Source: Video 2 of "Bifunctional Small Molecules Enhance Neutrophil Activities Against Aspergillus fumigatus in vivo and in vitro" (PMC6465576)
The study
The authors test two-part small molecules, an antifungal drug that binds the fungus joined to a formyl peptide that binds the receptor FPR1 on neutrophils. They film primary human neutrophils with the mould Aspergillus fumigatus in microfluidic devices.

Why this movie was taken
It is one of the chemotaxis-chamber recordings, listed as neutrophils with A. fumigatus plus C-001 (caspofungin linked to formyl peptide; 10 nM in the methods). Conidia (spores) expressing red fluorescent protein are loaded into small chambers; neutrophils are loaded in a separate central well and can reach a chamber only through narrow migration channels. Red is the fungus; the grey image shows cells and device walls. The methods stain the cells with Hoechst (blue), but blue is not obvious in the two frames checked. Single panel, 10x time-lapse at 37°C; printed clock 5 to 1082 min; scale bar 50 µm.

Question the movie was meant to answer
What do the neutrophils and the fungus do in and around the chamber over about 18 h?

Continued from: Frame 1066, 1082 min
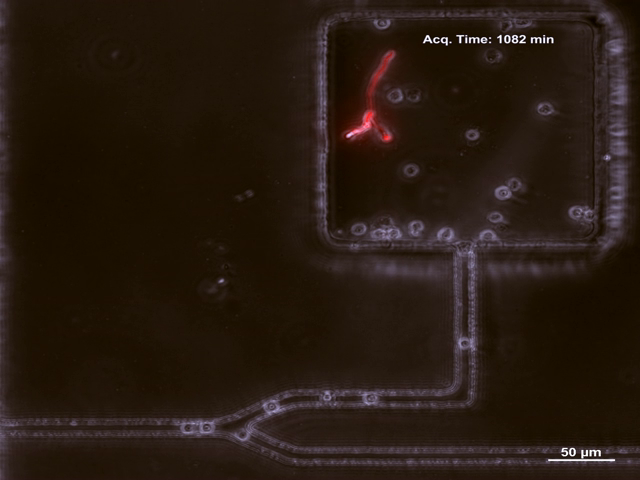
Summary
Neutrophils reach the fungus by crawling through narrow channels and must contain it before it forms a hypha. Recruitment came early: about five cells occupied the chamber at 5 min and 18 to 20 by 95 min, mostly arriving by 65 min, after which the count barely changed. One neutrophil captured the RFP-marked conidium by 35 min and carried it across the chamber, but it was slipping free by 153 min and lay exposed from 198 to 258 min. Its RFP signal was already rising then. A neutrophil recaptured it by 271 to 287 min and held it, probably engulfed, for about seven hours. Inside that cell the fungus kept brightening and, from about 440 min, swelled; it was drawn out by 677 min and had a distinct germ tube by 722 min. The hypha grew at roughly 13 µm/h, outgrew its carrier, branched by about 962 min, and reached about 70 µm with a branch of roughly 24 µm by 1082 min. No swarm formed. The carrier became indistinct, and many neutrophils were barely moving or lined the entrance-side wall.

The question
Partly answered. The movie clearly shows what the cells and fungus do: neutrophils enter early (5 to 95 min), capture, lose and recapture one conidium (35, 153, 287 min), hold it while it swells (317 to 662 min), then fail to stop germination and branching (677 to 1082 min). So the conidium survived, and containment was temporary. The movie does not show why. Cells also used the bypass and did not gather around the fungus, so attraction to it is unproven. The companion recording listed as untreated does not settle the drug's effect: its chamber starts with dozens of particles, many probably conidia, its neutrophils bunch around fungal clumps from about 134 min, hyphae emerge at about 583 to 613 min, and they fill the chamber by about 1003 min. The fungal load differs too much to credit C-001 with the later, sparser growth here. Confirmed treatment, matched loads, caspofungin-only controls and more chambers are needed. One fungus is one outcome.

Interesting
1. Two adjacent neutrophils keep nearly the same spot, the fainter from about 20 to 35 min and the other from about 138 min to the end, although the hypha grows within about 20 µm. They may have been stuck or dying early, so their inaction is weak evidence of failed recognition. The fixed position is fairly certain; the cause is not. Viability dye and calcium imaging would test it.

2. The fungus was probably active long before its germ tube showed. RFP rose about 30% from 153 to 228 min, mostly while it lay free, and about fourfold more by 557 min inside a neutrophil, with measurable swelling from about 440 min. Signal and width rose together, which loss of focus would not give. Capture therefore seems not to have stopped early germination, though it may have slowed it. Three-dimensional membrane and phagosome imaging, with a fungal viability reporter and free conidia alongside, would test it.

3. Recruitment peaked while the fungus was still a compact conidium, and the growing hypha drew no lasting influx. An initial gradient or loading flow, then desensitisation or exhaustion, could explain this; confidence is low. Empty chambers, tracer beads, FPR1 blockade and fresh neutrophils added late would separate these.

